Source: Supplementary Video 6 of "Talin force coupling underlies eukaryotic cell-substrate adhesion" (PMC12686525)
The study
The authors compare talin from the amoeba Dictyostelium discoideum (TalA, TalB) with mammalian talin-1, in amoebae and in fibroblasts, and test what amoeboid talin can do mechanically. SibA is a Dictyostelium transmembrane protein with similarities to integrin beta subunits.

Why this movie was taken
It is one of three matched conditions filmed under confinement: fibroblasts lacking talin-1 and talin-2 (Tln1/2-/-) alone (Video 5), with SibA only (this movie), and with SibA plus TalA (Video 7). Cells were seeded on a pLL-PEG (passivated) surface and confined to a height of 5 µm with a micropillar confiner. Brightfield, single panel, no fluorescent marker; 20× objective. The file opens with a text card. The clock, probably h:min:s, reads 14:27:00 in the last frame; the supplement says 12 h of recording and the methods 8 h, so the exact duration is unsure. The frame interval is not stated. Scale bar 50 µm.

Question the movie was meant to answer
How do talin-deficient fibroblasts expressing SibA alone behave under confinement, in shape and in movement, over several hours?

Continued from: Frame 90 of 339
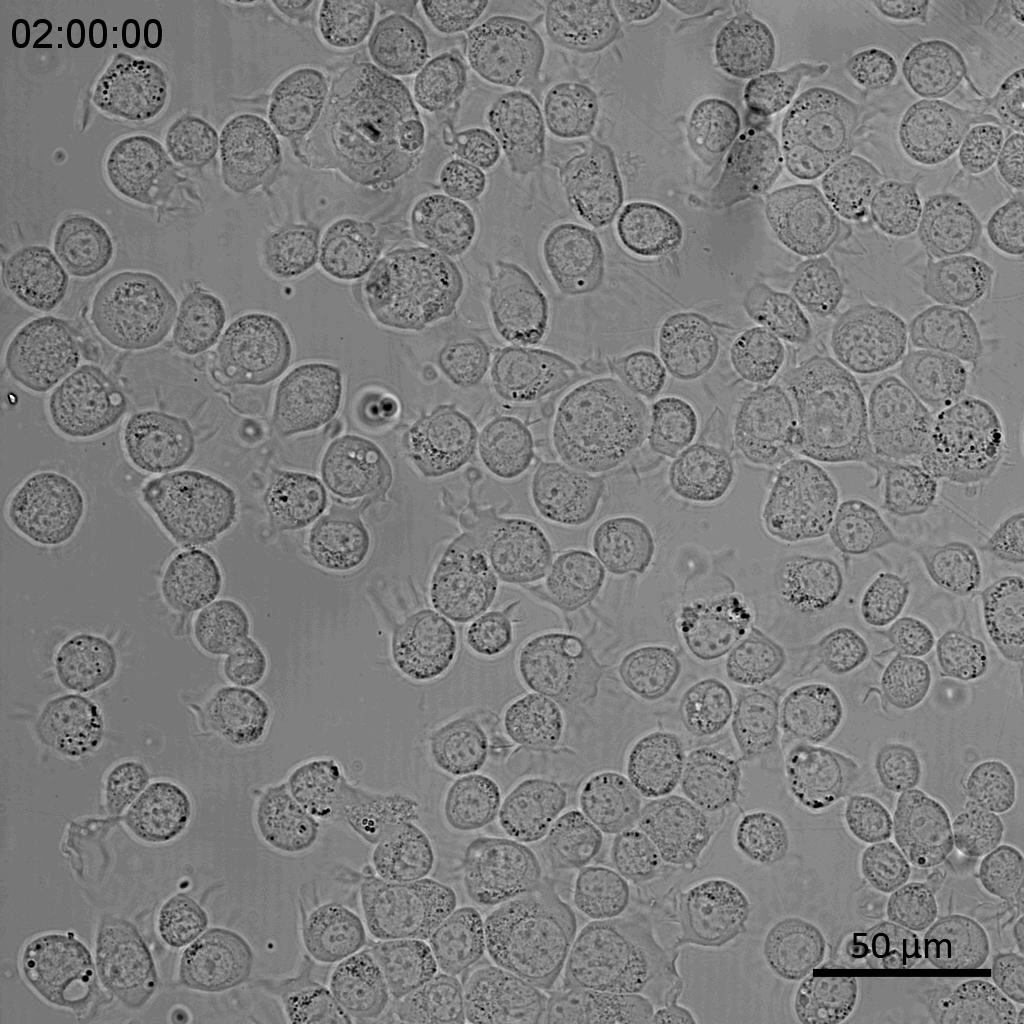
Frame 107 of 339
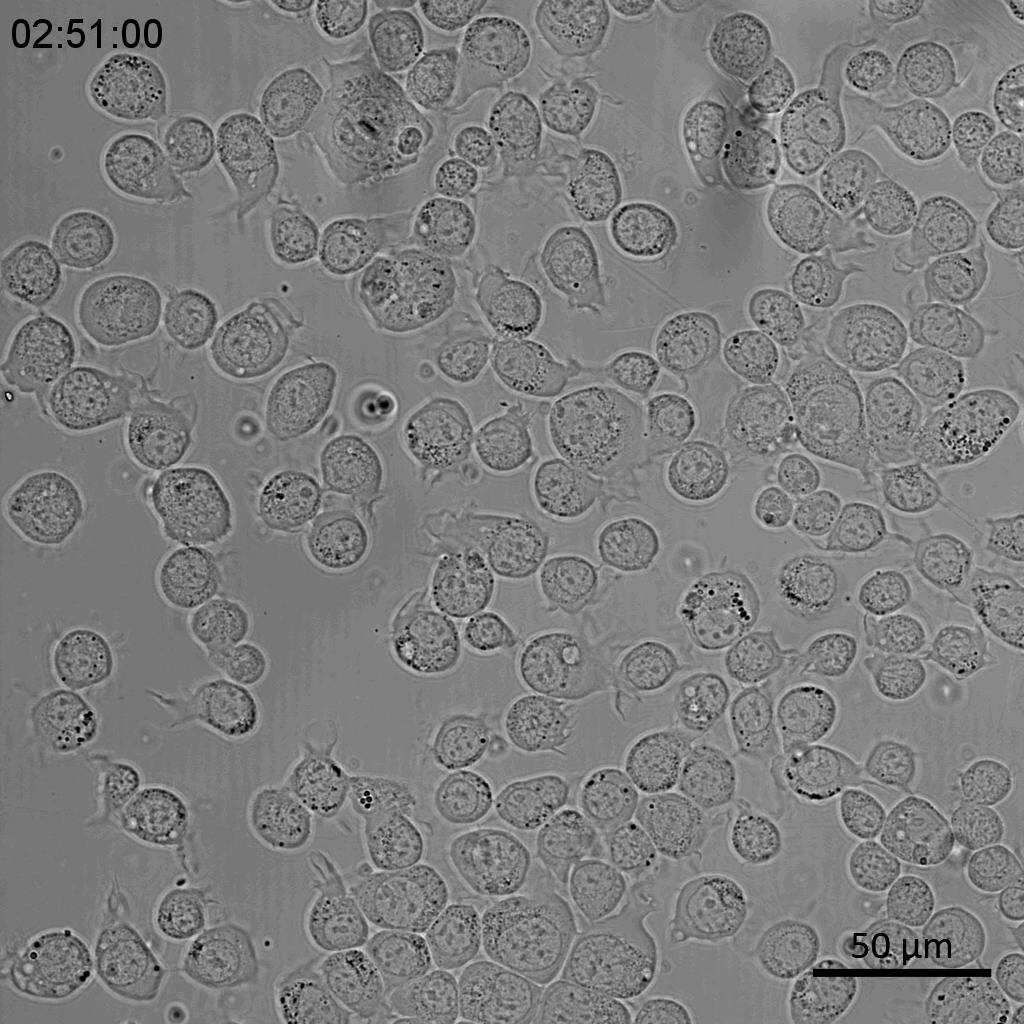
The most striking event is one large fibroblast cleaving three ways. Right of the large central cell, it is trilobed by 2:09 and forms three rounded bodies of similar size by 2:27, which persist to 2:51. Each lobe contains a dense patch, probably chromosomes, so this is probably cytokinesis on a tripolar spindle. Division into three or more daughters is known in other cells under mechanical confinement (PMC3382600), and polyploid cells with extra centrosomes, which a large cell could be, are also prone to it. The cortex can again constrict strongly, yet this does not produce travel, and separate outlines do not show that the bridges were cut.

In the left-hand chain, the waist between the two products of the earlier division has broadened, an early hint that a furrow here can relax.

More cells become pear-shaped or draw out long tails, and the granule-rich cell beside the cluster stretches from a disc into an oval over roughly half an hour. Their bodies nevertheless stay among the same neighbours, consistent with brief, weak contacts.

The domed cell is round again, with its granules enclosed in a continuous outline, so a reversible protrusion now seems likelier than a failing cell.

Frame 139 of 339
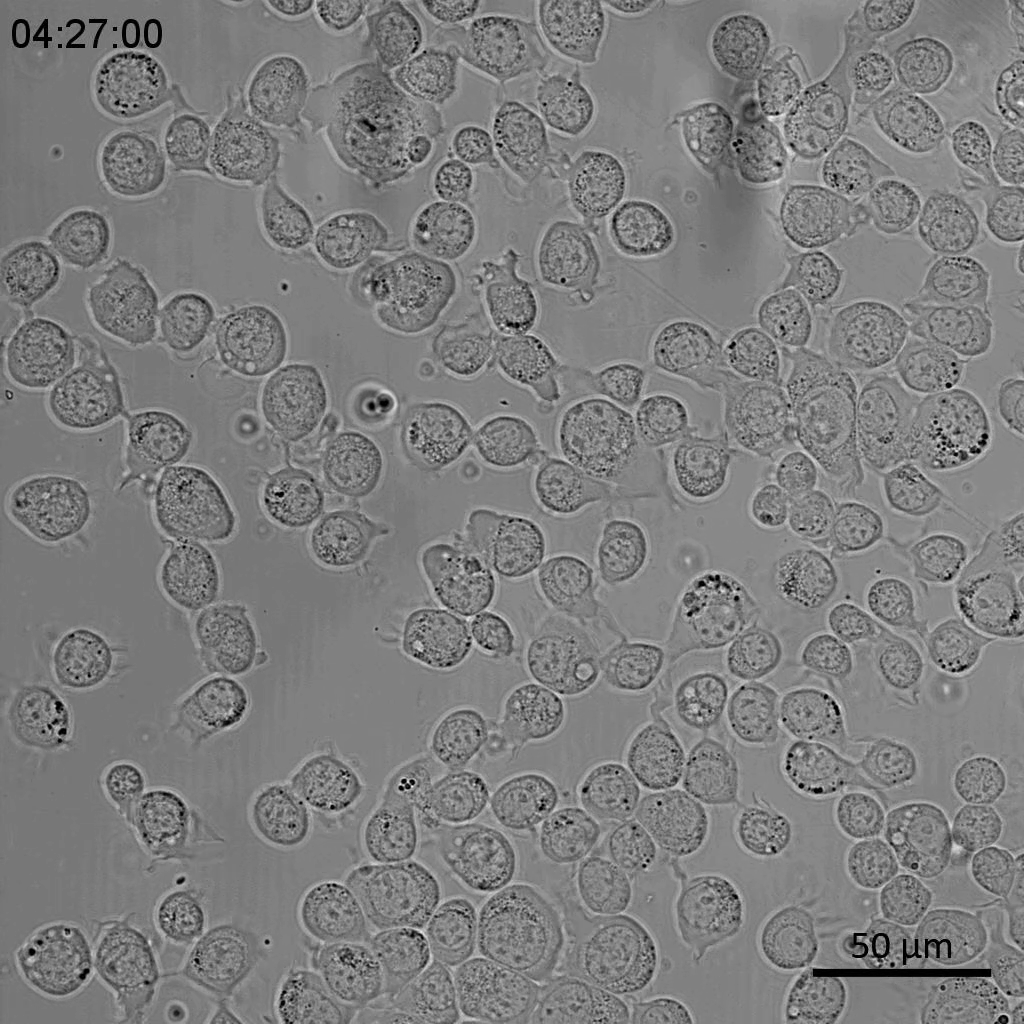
Furrows made during earlier divisions now reopen. In the left-hand chain, the two products of the cleavage at 54–63 min lose the waist between them after 2:51; by 3:36 they are one body with a small lobe, and by about 4:00 one smooth oval. Because the two were sisters, regression of an uncut division is likelier than fusion of strangers. In other work, fibroblasts without integrin adhesion stall at abscission (PMC5823655), and some become binucleate (PMC6702736); confinement could contribute too.

Below and to the right of the three-way cleavage, the two sisters of the 45-min division move apart instead. One elongates from about 3:24 and ends some 12 µm away against another neighbour, still tied to its sister by a thin tail at 4:12. It is a real displacement, but pulling on neighbours, weak wall friction or pushing between sisters could explain it.

The cell that formed the clear dome develops thin, broad skirts from 3:24 onward without leaving its place, so it is viable and can partly spread without talin. The oval granule-rich cell beside the cluster rounds up again, so its stretching was reversible. The three products of the tripartite cleavage keep separate outlines, although uncut bridges could still join them.

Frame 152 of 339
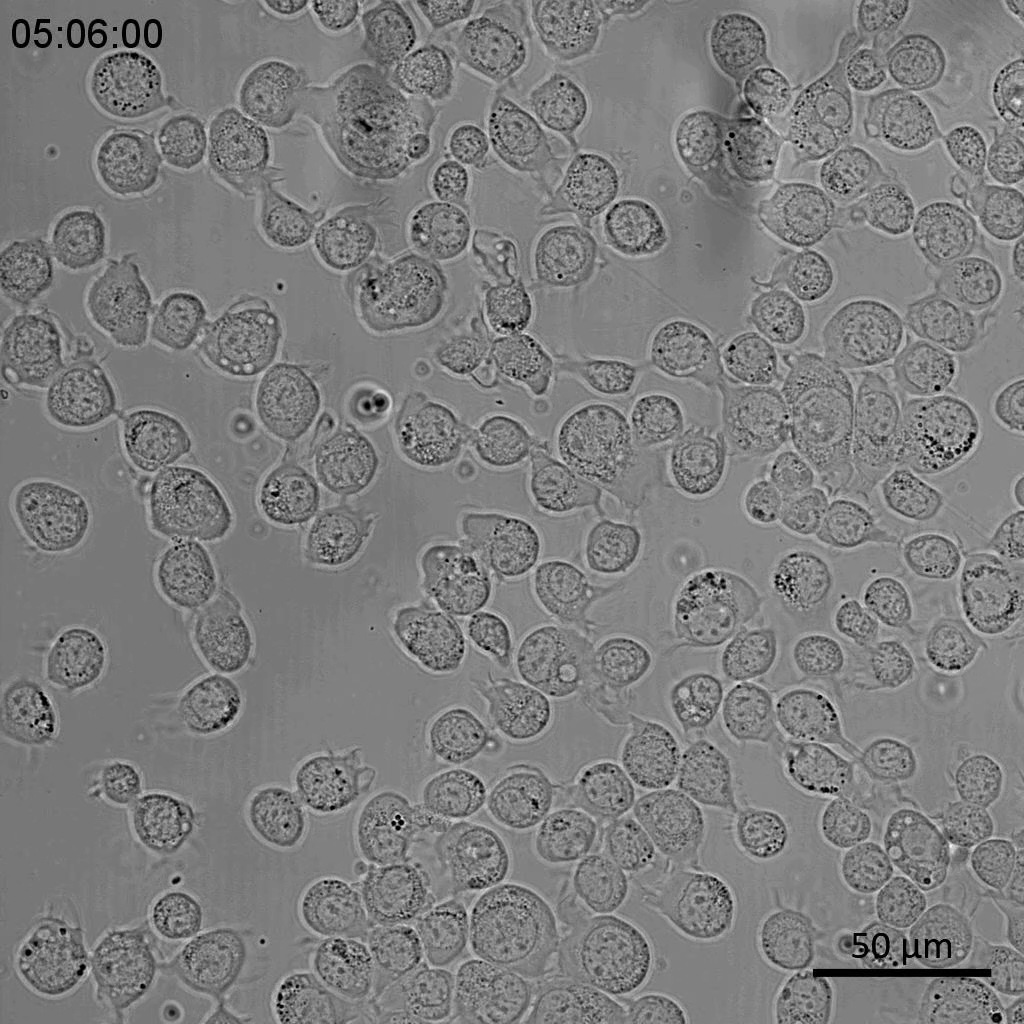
The fibroblasts keep swapping one protrusion for another around bodies that stay in place, so the lack of travel now extends past five hours. A cell at the lower edge of the lower cluster has a tail pointing away from the group at 4:27 and, by 5:06, a broad thin sheet on nearly the opposite side; its polarity reverses while its body stays among the same neighbours. In the left-hand chain, the lowest cell draws out a long tail by 4:33, then shortens it and rounds up with short spikes.

Near the lower cluster, one cell draws in a lobe that had reached onto the granular remnant beside it, and four dark particles travel with the lobe some 10 µm to lie over the cell body while the rest of the remnant stays outside. The cortex can therefore pull on a load it holds, and the particles may have been taken up, though lying on the surface is possible.

The large cell just below begins to bleb around its edge at 5:06, having been smooth shortly before, a possible early sign of stress or death.

Right of centre, several flatter cells with visible nuclei stay pressed together along fairly straight borders. Cadherin-type contacts, which do not require talin, could hold them, although crowding alone might suffice.

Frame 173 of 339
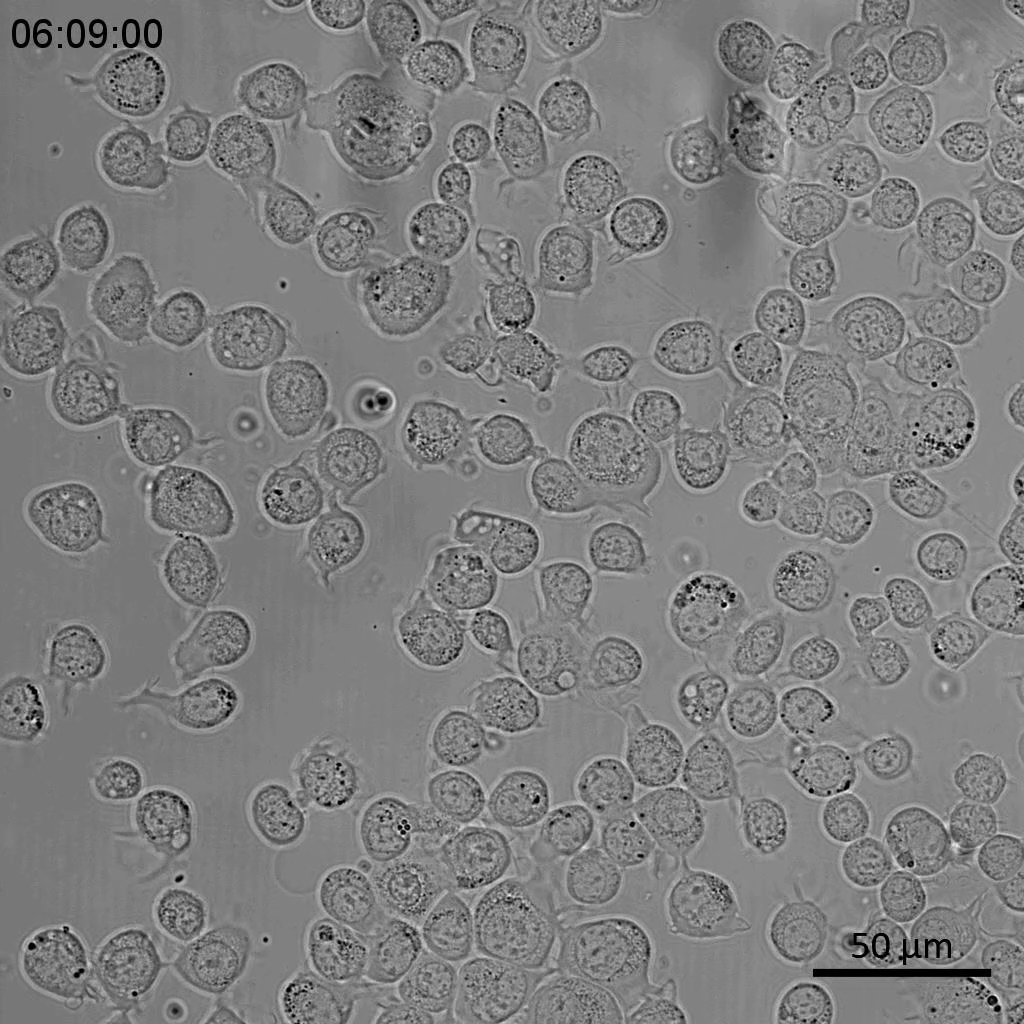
One fibroblast in the lower cluster appears to be dying. It blebs vigorously from 5:06 to about 5:27, then its small blebs subside, its granules draw in around the nucleus, and from 5:33 a smooth, clear, granule-free bleb inflates beside it, from about 7 µm to 15 µm wide by 5:45 and nearly 20 µm by 6:09. Steady one-way inflation, unlike the brief growth and retraction of a motile bleb, fits cell swelling with a membrane blister; without a viability marker this remains an inference.

Elsewhere, cells still extend and withdraw protrusions without passing their neighbours, now beyond six hours. The lowest cell in the left-hand chain again draws out a tail, roughly 15 µm by 6:09, while its body stays put. The tail therefore reaches outward instead of being left behind by a departing cell, but it transmits too little force to pull that cell along.

Recoil remains common. The granule-rich cell that once formed a dome loses its broad skirt by about 5:39 and becomes round, and the upper cell of a granular pair below it withdraws a tail by 5:27. Cortical tension probably rounds both cells as weak contacts release.

The small cells of the three-way cleavage still lie together with faint borders, which neither proves nor excludes completed division.

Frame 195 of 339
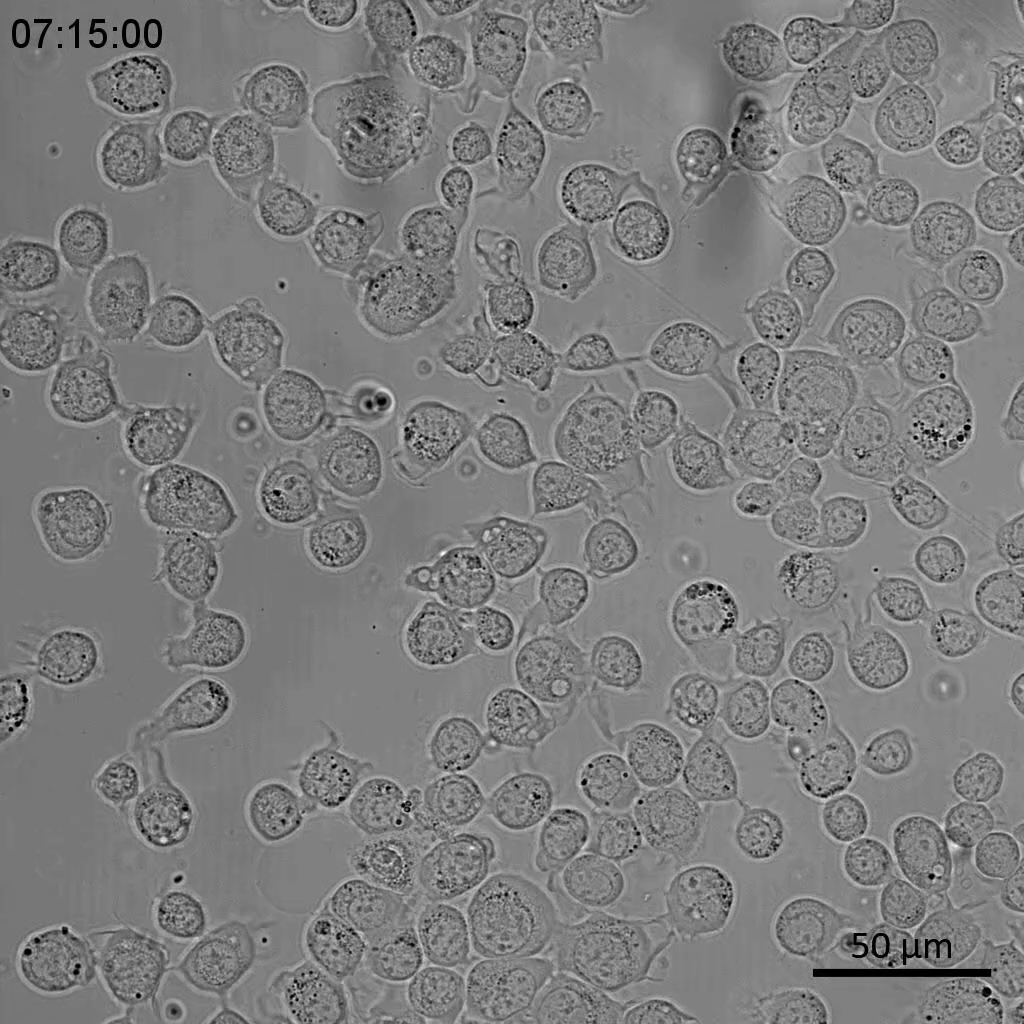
A second division comes undone. Right of the lower centre, the two sisters of the 45-min cleavage, still linked by a narrow neck through much of the preceding hour, round up side by side and stay distinct at 6:54. They join broadly at 6:57 and form one larger body by 7:03. The persisting link between sisters favours a late failure of cytokinesis, about six hours after the furrow closed, over fusion or engulfment, though no midbody is visible to settle it.

The fibroblasts otherwise redirect their protrusions without travelling, now past seven hours. The lowest cell of the left-hand chain keeps a tail for most of this hour, yet its body barely shifts; even a lasting extension does not tow it, which points to weak force transmission rather than brief protrusion. The vacuolated cell below it has a tail toward one side at 6:54 and, by 7:15, one toward the chain, again repolarising in place.

The clear bleb of the apparently dying cell in the lower cluster keeps enlarging, to about 25 µm by 7:00, without retracting.

Another left-hand cell extends a process around a nearby refractile particle, perhaps an early phagocytic contact, since uptake is not visible. The large central cell gains a pointed fringe, while a lower cell loses its corner and rounds up.

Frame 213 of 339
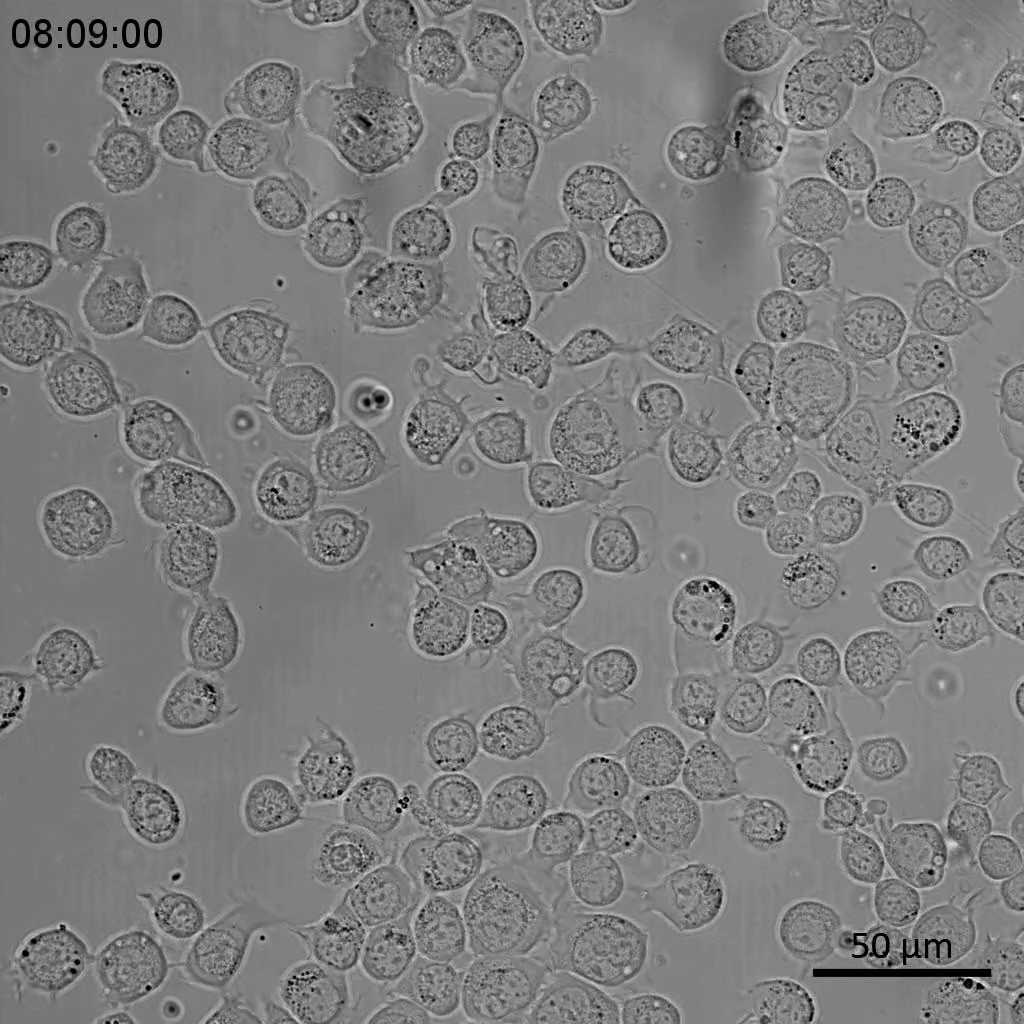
The fibroblasts keep spending cortical activity on shape instead of travel, now past eight hours. The lowest cell of the left-hand chain finally loses its long tail and rounds up almost where it was, while the vacuolated cell below loses its process toward the chain and extends a short one elsewhere. The large central cell exchanges its lower pointed fringe for a broad sheet on the opposite side, again without following it. The once-domed granular cell stretches a thin skirt to the neighbour beneath, yet its body stays put; such a bridge may reflect cell-cell contact as much as grip on the walls.

The left-hand cell that had reached around a refractile particle has withdrawn its process, leaving the particle outside. My earlier suggestion of early phagocytosis therefore gains no support, at least as completed uptake.

In the lower centre, clear vacuoles become prominent in one cell around 7:24 and are gone by 7:51, probably macropinosome turnover, showing that membrane traffic remains active.

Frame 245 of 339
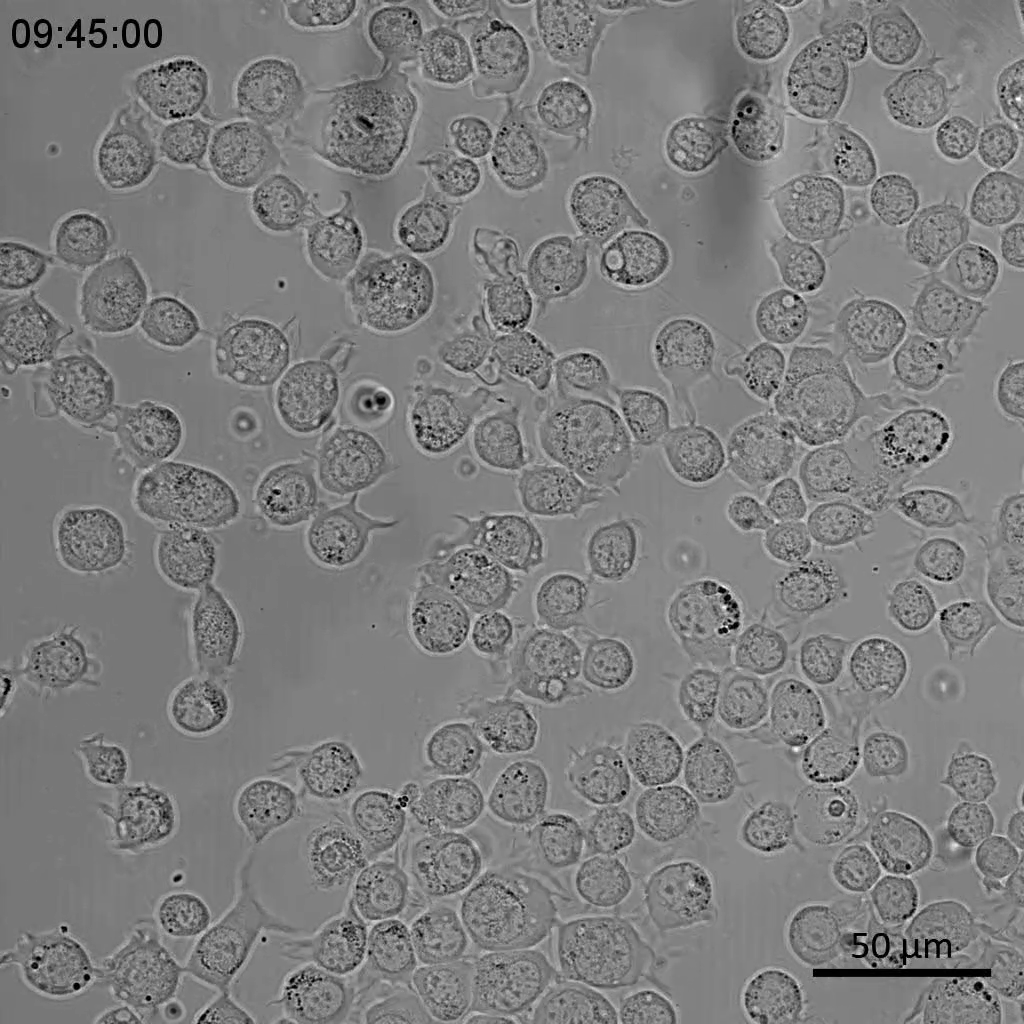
The fibroblasts still redirect extensions around bodies that barely travel, now past nine and a half hours. Right of the large central cell, a cell loses its bridge to one neighbour, sends a tail the opposite way by 8:57–9:12, then rounds up and by 9:45 points a tail at a third cell, all nearly in place. The central cell withdraws its sheet, and two small neighbours settle against it, one shifting about 7 µm; retraction or cell contact may have drawn them in, so this is not clear migration.

Near the lower left, one cell becomes spindly, its thin process running along the edge of the large clear bleb toward a neighbour. Its body stays put, so fibroblast-like elongation can occur without talin, perhaps held by cell contacts.

One cell holds a roughly 7 µm vacuole for at least half an hour, longer-lived than the earlier presumed macropinosomes.

At lower right, a small cell blebs until about 8:45, then smooths, swells and pales, while the ring around its nucleus tightens between 8:57 and 9:12 into a compact dark body. This is probably the cell's own nucleus condensing as it swells and dies, a second probable death, although no viability marker is present.

